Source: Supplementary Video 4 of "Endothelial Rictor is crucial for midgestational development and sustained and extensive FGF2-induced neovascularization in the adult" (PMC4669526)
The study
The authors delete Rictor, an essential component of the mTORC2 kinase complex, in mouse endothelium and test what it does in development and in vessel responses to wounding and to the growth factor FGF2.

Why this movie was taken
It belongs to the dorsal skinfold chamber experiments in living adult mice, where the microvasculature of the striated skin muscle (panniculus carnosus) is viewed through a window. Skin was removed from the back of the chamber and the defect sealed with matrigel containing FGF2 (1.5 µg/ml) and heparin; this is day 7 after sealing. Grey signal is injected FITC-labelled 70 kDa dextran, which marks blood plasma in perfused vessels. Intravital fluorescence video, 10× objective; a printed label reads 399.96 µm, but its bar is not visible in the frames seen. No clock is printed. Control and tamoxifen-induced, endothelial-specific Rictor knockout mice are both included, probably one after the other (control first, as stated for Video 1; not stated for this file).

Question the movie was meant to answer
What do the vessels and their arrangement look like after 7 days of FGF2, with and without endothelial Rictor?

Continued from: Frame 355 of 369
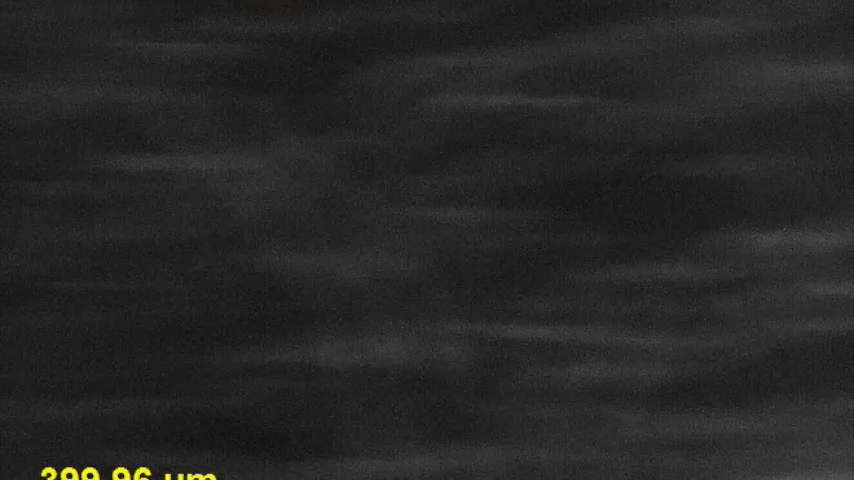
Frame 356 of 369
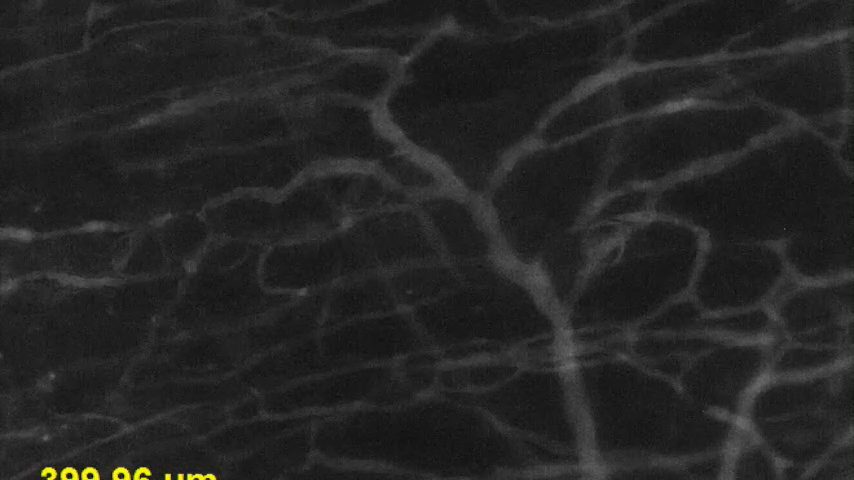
The Rictor-deficient vessels were intact all along: the trunk, arching capillary, frayed cluster and fibre-aligned bundle return with their arrangement unchanged once movement slows, confirming that motion hid them, not constriction or lost perfusion.

The tissue now entering view shows what the trunk serves on its other side. A winding side vessel runs from it to a chain of small loops, which meet brighter fibre-aligned capillaries. Nearby, a thin capillary makes a hairpin turn; its lower limb seems to end at a bright point, but a faint line continues beyond, so it is probably not a blind sprout. Hairpins and small meshes could reflect FGF2-driven remodelling that persists without Rictor, or ordinary anastomoses.

The "stub" on the other winding vessel needs rereading: signal is brighter where they meet, so it is probably a capillary crossing over or under. Its gap from the oblique capillary remains, leaving their link unproven.

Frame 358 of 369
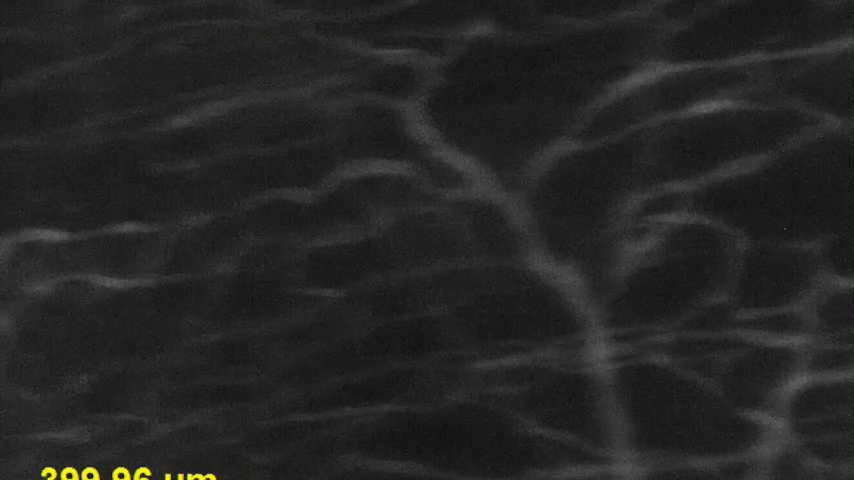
The Rictor-deficient vessels do not remodel here; every branch moves together along the fibre axis, and the bed stays perfused. The chain of small loops, the hairpin's bend and the tiny curl in the frayed cluster seem to vanish in the last step, while fibre-aligned capillaries survive as streaks. As before, loss that depends on orientation points to tissue travelling through the view, not regression, constriction or halted flow.

One connection is newly suggested. Where the two bright capillaries beyond the small loops come further into view, the upper one bends toward the lower, so they may join in a loop at their far ends. With the small loops between their near ends, this would give plasma a closed side circuit. Blur prevents confirmation, and the upper capillary could instead pass by. Such a loop could be normal anastomosis or FGF2-driven branching that persists without Rictor, so it does not shift the comparison with control.

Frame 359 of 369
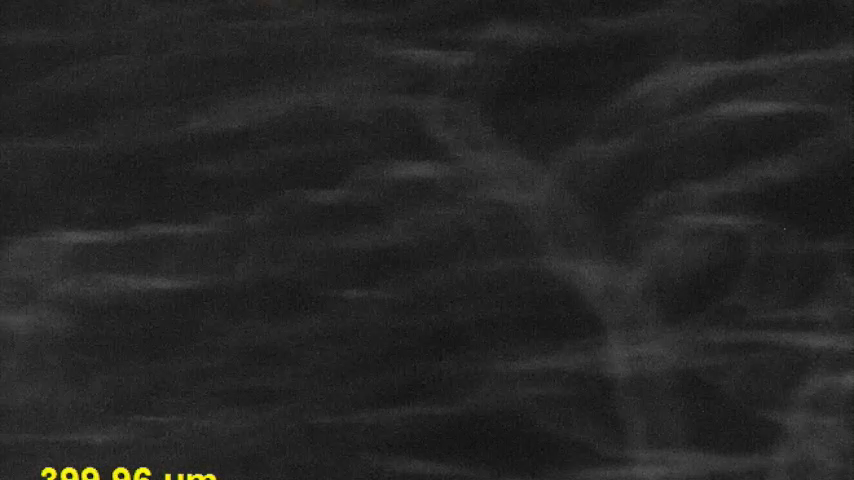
The Rictor-deficient vessels do not visibly remodel; the bed stays perfused and again slides along the fibre axis too quickly to be resolved. The trunk seems to widen and dim, but its plasma signal is spread sideways as every vessel shifts together, so this is motion blur rather than dilation or fading perfusion. The arching capillary loses its cross-fibre limb yet keeps its crest as a streak, which again rules against regression.

Signal now fills the narrow gap between the trunk and the frayed cluster, giving a Y-shaped junction. This does not confirm that the cluster drains into or is fed by the trunk, because the gap was visible one frame earlier. Nor does it show leakage. The possible far-end loop between the two bright capillaries is also hazy, so that side circuit remains unproven, and the comparison with control is unchanged.

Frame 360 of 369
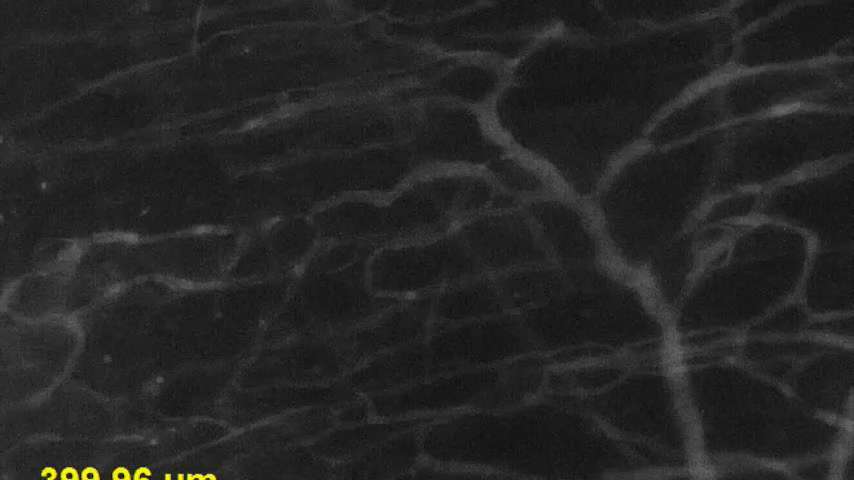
The Rictor-deficient vessels reappear in their earlier arrangement as movement slows, and the trunk's smooth, narrower outline confirms that its widening was blur, not dilation.

Sharper focus strengthens the side circuit. The two bright capillaries beyond the small loops now appear to join at their far ends through a curved segment, from which another limb bends away. With the small loops at their near ends, plasma probably has a closed detour, fed or drained through the winding side vessel. Faint haze around the curve could be deeper plasma or slight leakage.

The frayed cluster tapers to the trunk with little or no gap, so a connection there is more likely, and the curl on its edge looks like a genuine fine loop. The bundle's lines brighten where they cross the trunk, again favouring overlap.

Endothelium without Rictor thus carries irregular loops locally, but whether FGF2 induced them remains open. The oblique capillary still stops short of the winding vessel; a blind sprout remains possible.

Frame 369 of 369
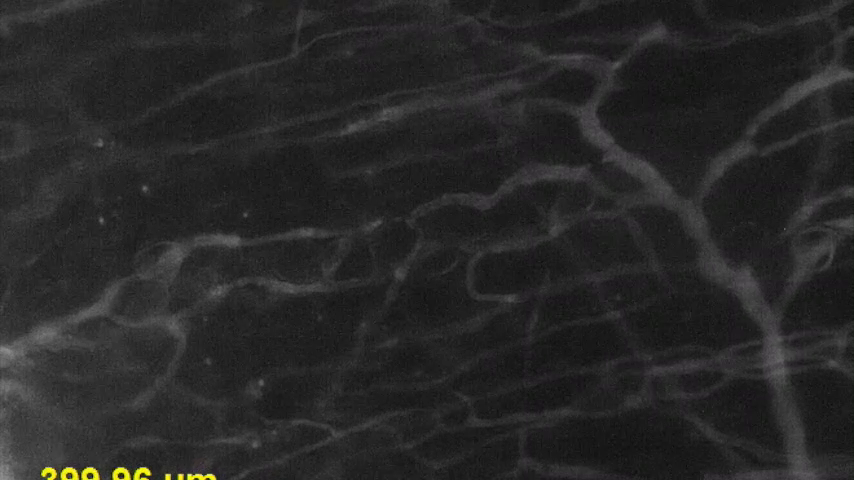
The Rictor-deficient bed stays perfused without visible growth; travel along the fibres slows, then the view settles, and the newly entered tissue confirms the side circuit. The two bright capillaries join at their far ends in a closed ring, with a smaller loop on the upper one. The ring continues into a widening vessel heading for a bright, hazy area, so plasma probably has a through-route between this vessel and the trunk rather than only a local detour.

That haze holds steady while the view is still. It could be escaped dextran, a deeper large vessel or the matrigel border, which is unmarked. Irregular loops lie close to haze, as in the control, so dark tissue between capillaries is not a general feature of the knockout. Sharper focus also shows the frayed cluster's curl as an open fine loop, with its stem meeting the trunk.

Endothelium without Rictor therefore carries local loops within a mostly fibre-aligned network. The control's wide, winding vessels still look more prominent, which fits a weakened FGF2 response, but unmatched fields cannot establish it.

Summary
Endothelial cells line muscle-fibre-aligned capillaries that connect with larger trunks. FGF2 should make them migrate, divide and remodel, with mTORC2 relaying part of that signal. Plasma dextran shows only perfused lumens, so the movie records two established day-7 networks; changes come from travel, refocusing and the switch of animal, not visible growth.

In the control (frames 25–187), ordered capillaries lie beside or beneath wide, winding vessels, loops, short branches and a knotted mass (frame 187). Much of the haze resolves into deeper vessels. The recording cross-fades around frame 211.

The Rictor-deficient bed (frames 254–369) is perfused and mostly fibre-aligned, with tapering trunks and a large, smooth vessel (frame 276). Refocusing separates overlapping layers (around frames 290 and 340). Brief losses reflect motion: across the fibres at frames 312–320, along them at frame 355, with the vessels returning each time. By frame 369 a closed ring joins a widening vessel near a hazy area, so loops also occur without Rictor.

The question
Partly answered. At day 7, control vessels (frames 25, 139–187) look irregular, with wide, winding segments and cross-fibre branches among ordered capillaries. Rictor-deficient vessels (frames 254–369) are generally finer and more fibre-aligned, feeding or draining through smooth, tapering trunks, yet they also form meshes, arcades and a ring (frames 313, 350, 369). In sharp fields with the same printed scale label, typical traced lumens are about 1.4–1.9 times as wide in the control, although blur and choice of field affect this. The contrast fits a weaker FGF2 remodelling response without endothelial Rictor, but not its absence.

Companion recordings limit how much belongs to FGF2. An unstimulated Rictor-deficient bed already has cross-links and loops, and diluent-sealed beds of both genotypes show irregular, looped vessels at day 7. Wounding and matrigel may therefore contribute, while loops in the knockout need not be new. This movie shows one recording per genotype, without the same site earlier, and depth and distance from the matrigel are unmatched. Neither new growth nor leakage is measured.

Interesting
1. Loops occur in both genotypes, whereas wide, winding vessels are more prominent in the control. Rictor might matter more for vessel enlargement than for branching. Low confidence; measure diameter, tortuosity and branch density in depth-matched stacks, blinded to genotype, with and without FGF2.

2. The knockout's ring and smaller loop lie near haze (frame 369), possibly a local FGF2 response that escapes mTORC2 dependence, incomplete Rictor deletion, a response to wounding, or normal anastomosis. The ring is fairly certain, its origin is not. Mark the matrigel border, image the same site from day 0, and stain for intraluminal pillars, endothelial division and a recombination reporter.

3. The control's knotted mass (frame 187) and small bright specks between vessels in both genotypes could include phagocytes holding dextran; the mass could instead be a capillary tuft. Low confidence. Macrophages can supply growth factors, so their number might shape remodelling. Label endothelium and macrophages separately, follow a fresh dextran injection, and test macrophage depletion.

